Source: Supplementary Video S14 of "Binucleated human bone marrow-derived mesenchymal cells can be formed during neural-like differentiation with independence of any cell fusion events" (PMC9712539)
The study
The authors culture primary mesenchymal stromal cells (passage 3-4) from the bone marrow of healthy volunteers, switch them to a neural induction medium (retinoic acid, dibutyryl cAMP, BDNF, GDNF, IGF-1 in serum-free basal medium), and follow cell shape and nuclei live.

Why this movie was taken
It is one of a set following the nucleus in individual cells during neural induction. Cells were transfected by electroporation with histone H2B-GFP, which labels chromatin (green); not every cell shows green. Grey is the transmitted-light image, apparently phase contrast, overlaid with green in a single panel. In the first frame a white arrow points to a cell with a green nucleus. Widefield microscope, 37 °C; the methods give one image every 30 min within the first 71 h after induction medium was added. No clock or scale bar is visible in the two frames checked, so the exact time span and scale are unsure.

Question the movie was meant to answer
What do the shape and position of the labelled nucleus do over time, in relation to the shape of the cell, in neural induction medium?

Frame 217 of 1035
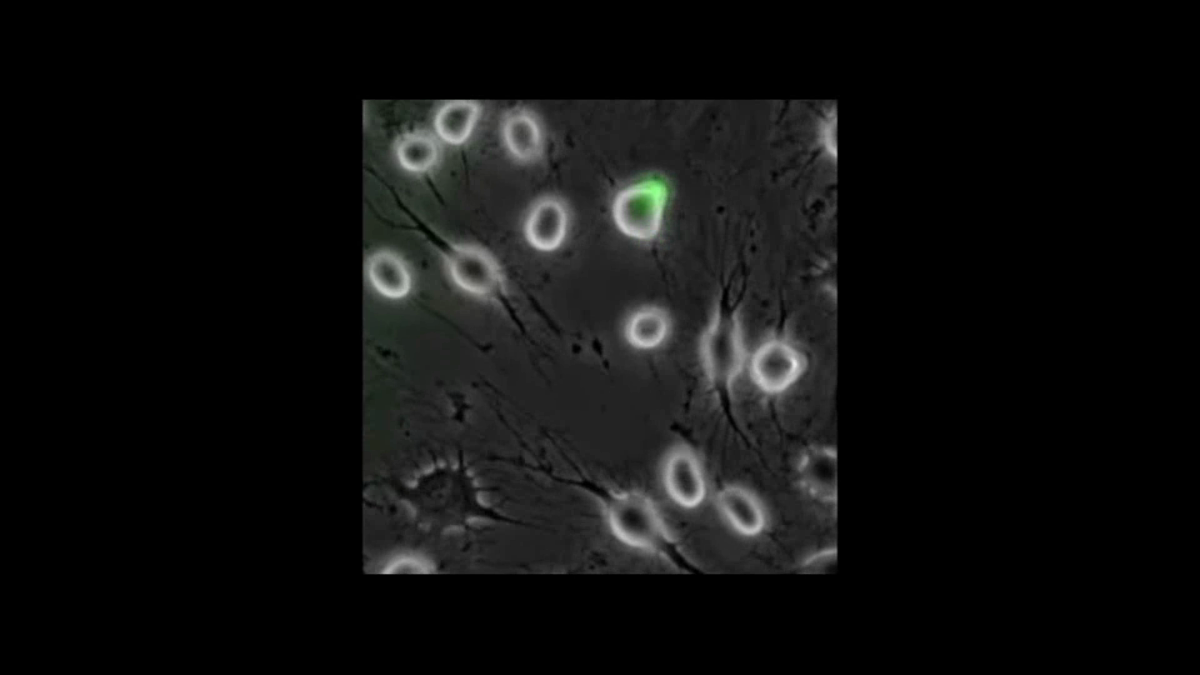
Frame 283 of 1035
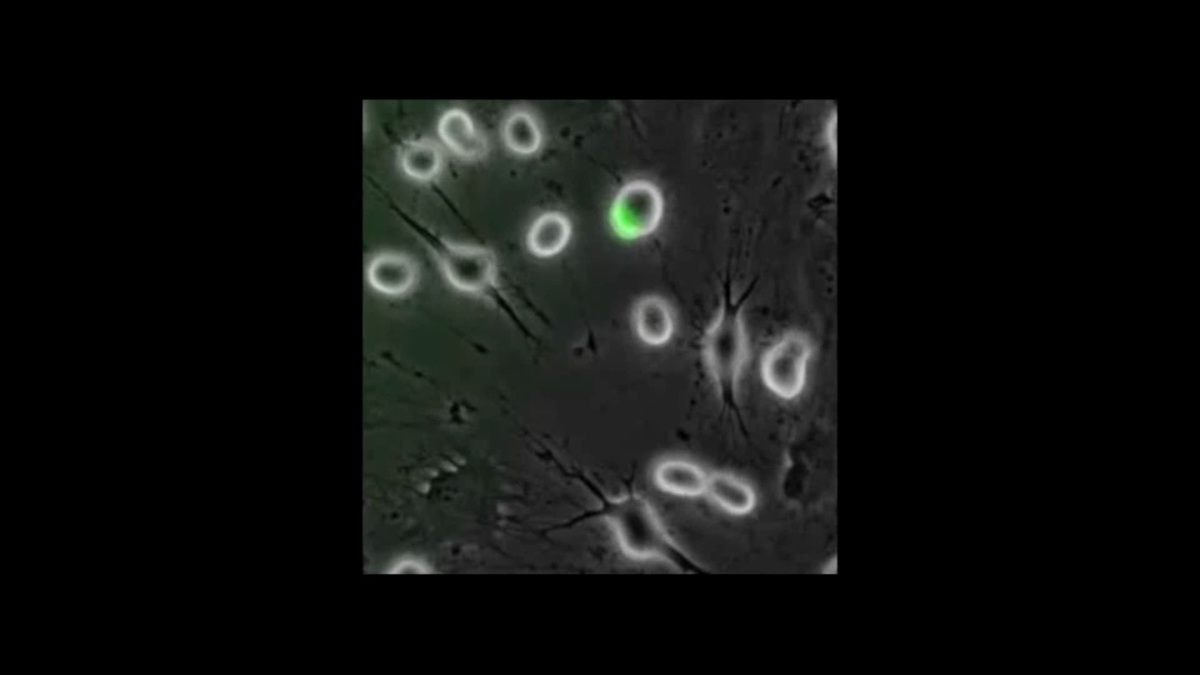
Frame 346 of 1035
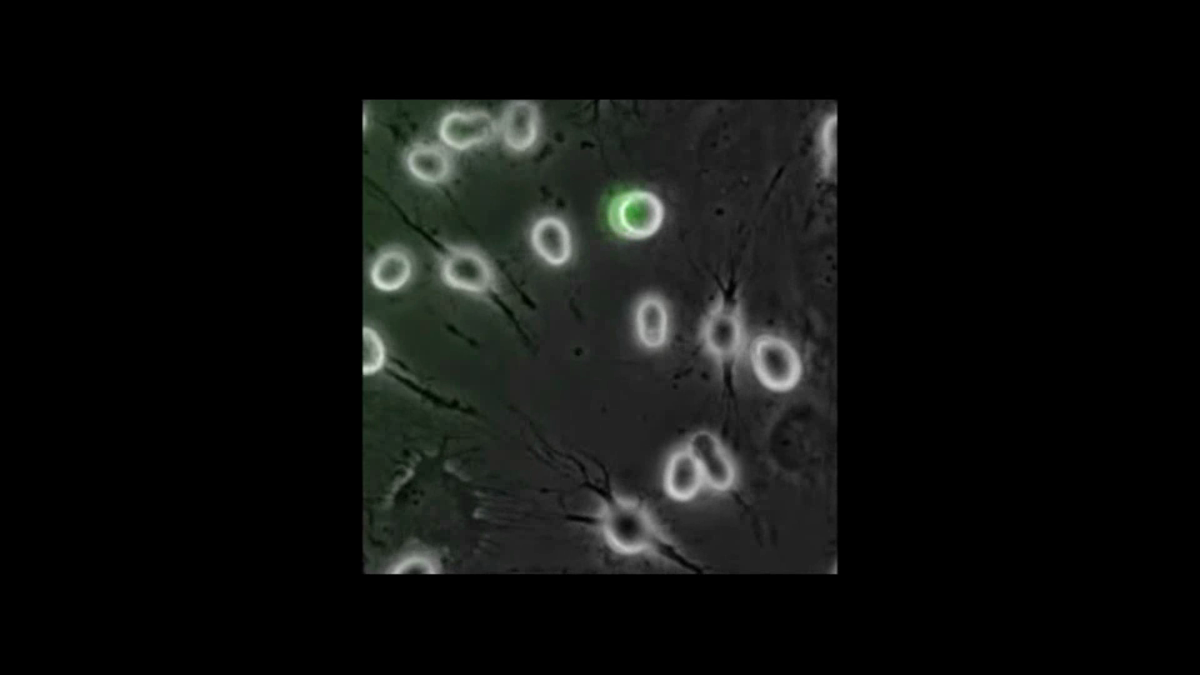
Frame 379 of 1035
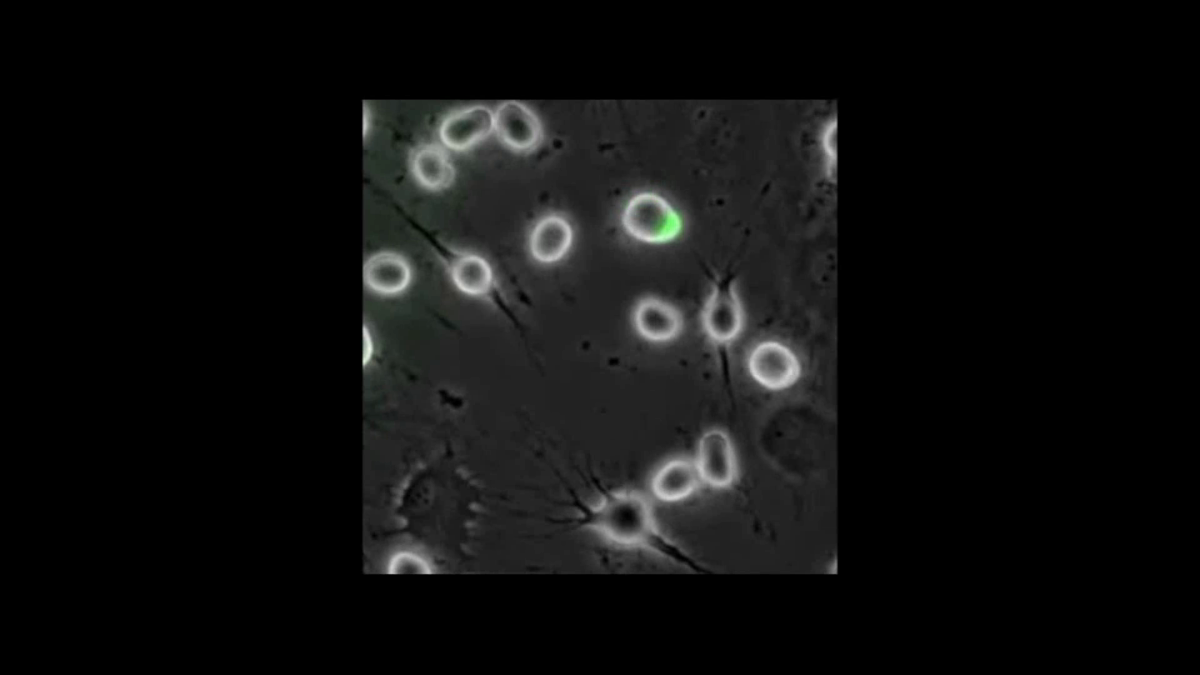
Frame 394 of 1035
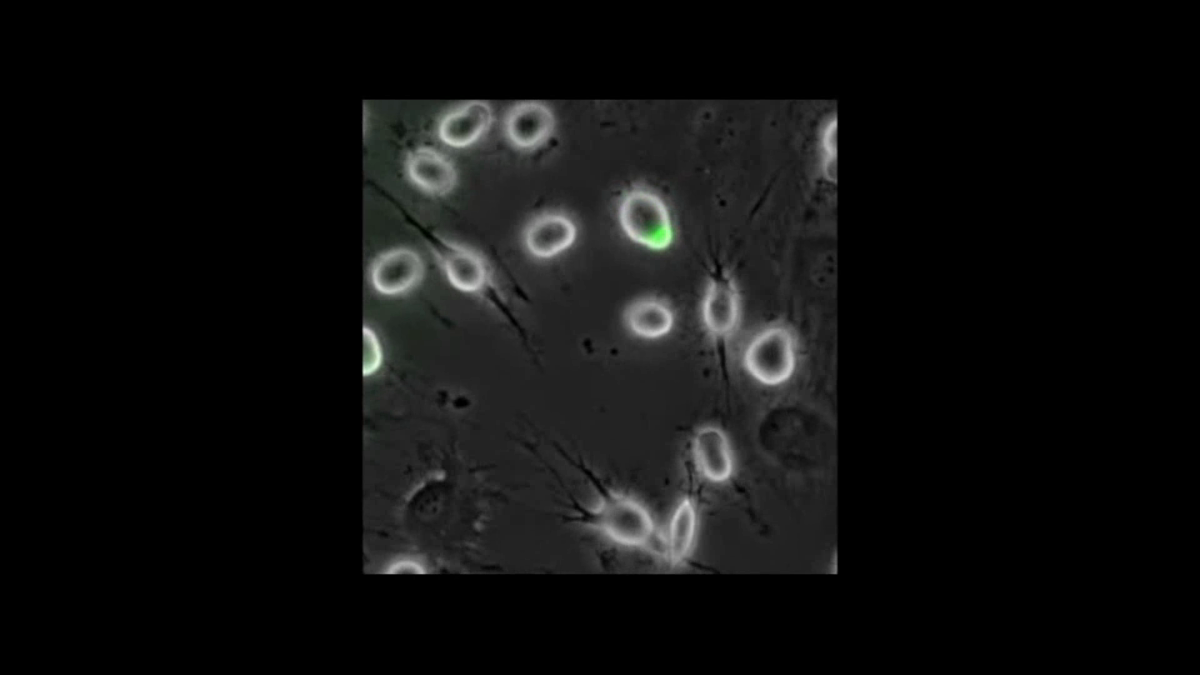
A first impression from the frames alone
The nucleus almost fills a necked bud, resembling a reversible, incomplete nuclear extrusion. Seen: at 295, 384 and 413 compact H2B-GFP chromatin occupies a knob joined by a neck to a larger body that shows little label. The bud later disappears, and the cell survives and branches. The notes offer cortical squeezing or a nucleus pushing outward. A further possibility, by inference, is that the cell partly sorts into nucleus-rich and cytoplasm-rich portions, as happens in enucleation but without completion. Established: erythroblasts expel nuclei using actomyosin, and actin disruption can let nuclei protrude from cultured cells. That this occurs here through raised cAMP is a guess.

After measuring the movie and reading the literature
Nucleus sits in a cell bump, then returns
For about 13 hours the nucleus of one rounded bone-marrow stromal cell repeatedly sits in a bump on the cell surface, as the authors already describe for such cells; nothing here shows a tight neck or a stalled attempt to expel the nucleus.

The tests that could decide for extrusion (3D shape, a contractile ring at the base, myosin or LINC disruption) cannot be run on this movie. What follows is one cell, seen in projection.

The labelled cell rounds up, then for roughly 13 hours carries its nucleus in a surface bump, and later grows branches. The bump is real: 17 of 26 time points have more than 15% of the green area beyond the inscribed body circle, against 1 of 8 and 1 of 14 earlier, and the median nuclear offset is 0.80 body radii against 0.30 at the start. In 18 of 18 elongated outlines the long axis points at the nucleus. That test is partly circular, since green contributes to the outline, but the grey halo is visibly pear-shaped too.

Three parts of the description are weaker. The neck is shallow: solidity 0.95-0.98 and concavity 1-4 pixels on a 25-pixel radius. The bump does not simply withdraw: 10 round outlines have about half the peak green of 18 elongated ones, with total green no lower. The likeliest inference is that the nucleus then lies above or below focus, though saturation biases the totals. And the end is gradual: a loose mask still flags 11 of 31 later time points, whereas a tighter measure flags 0 of 27. How fully the nucleus fills the bump cannot be measured.

The extrusion reading gains no support. The bump wanders, by a median 31 degrees per half hour, although tilt inflates that figure; no detachment was noticed. Three labelled cells in S7 and S11 show clearer bumps, so 2 of 5 movies opened repeat it; S8 and S15 show mainly peripheral nuclei, and S2 has no chromatin label.

The source paper reports the behaviour directly: nuclei move and generate protrusions that appear and disappear, shown in Figs 5, 6 and 7b. Fig S6, the still version of S14, could not be displayed; its legend concerns the later polarising phase. The group's 2024 follow-up (PMC10848534) reports protrusions almost devoid of actin filaments, tubulin at the rim, lamina-lined nuclei, none in control medium, and evidence against cell rotation. In the passages read it did not test myosin, LINC or a ring at the base, so the force is open.

Verdict: observation partly confirmed, behaviour already in the source paper, and the enucleation analogy an unsupported guess.

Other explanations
1. Reversible, incomplete extrusion like enucleation (about 4%). FOR: label-rich bump, label-poor body, up to 0.74 of green outside the body circle. AGAINST: direction wanders, neck shallow, no detachment noticed, follow-up protrusions actin-poor. A ring at the base was not tested by anyone I read, so it is not excluded.
2. Whole-cell rolling of a pear-shaped cell with a fixed eccentric nucleus (about 30% as a contributor, not exclusive). FOR: round outlines coincide with dim, spread GFP (10 round against 18 elongated), which counts partly against nuclear movement inside a still cell. AGAINST: the follow-up shows nuclei moving while cell projections stay put. Not tested here on the S14 cell.
3. Cortical squeezing or a bleb taking in the nucleus (about 15% as the driver). FOR: rounded cells are plausibly contractile (inference); actin-poor protrusions fit a bleb too. AGAINST: no direct evidence either way.
4. Registration shift, blur or saturation as the whole explanation (under 5%). AGAINST: the grey halo elongates too, and the bump points in all directions. They do make size and neck values untrustworthy.

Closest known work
Nearest, both opened: PMC9712539 (source): same cells, medium and nucleus-led transient protrusions; it does not describe this phase of the S14 cell or call it extrusion. PMC10848534 (Bueno 2024): same cells at higher magnification; a nucleus without lobes makes a single protrusion, up to about a cell diameter; actin-poor protrusions with tubulin rim; lamina-lined nuclei; rotation argued against; none in control medium; it proposes that nuclei sense and contact neighbours. Left as new: only the enucleation analogy, for which there is no evidence here.
PMC6779744 (opened in part): lamin A/C limits MSC passage through pores; different setting.
PMC3206950 (abstract only): blebs trap micronuclei, not whole nuclei.
PMC4701494, PMC7366696 (abstracts only): erythroblast enucleation, a completed process not shown here.

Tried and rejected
A first threshold mask was loose and caught retraction fibres; a tighter outline replaced it, but the two disagree after the window (11 of 31 against 0 of 27, using different measures and cut-offs). Alignment is partly circular because green enters the outline. The S7/S11 neck medians were discarded because masks broke or merged. Late values after about time point 80 were discarded (neurites). GFP size as a measure of compaction was rejected (saturation, blur, tilt). Searches for reversible or incomplete whole-nucleus extrusion in stromal or cultured cells found no direct match beyond the group's own papers.

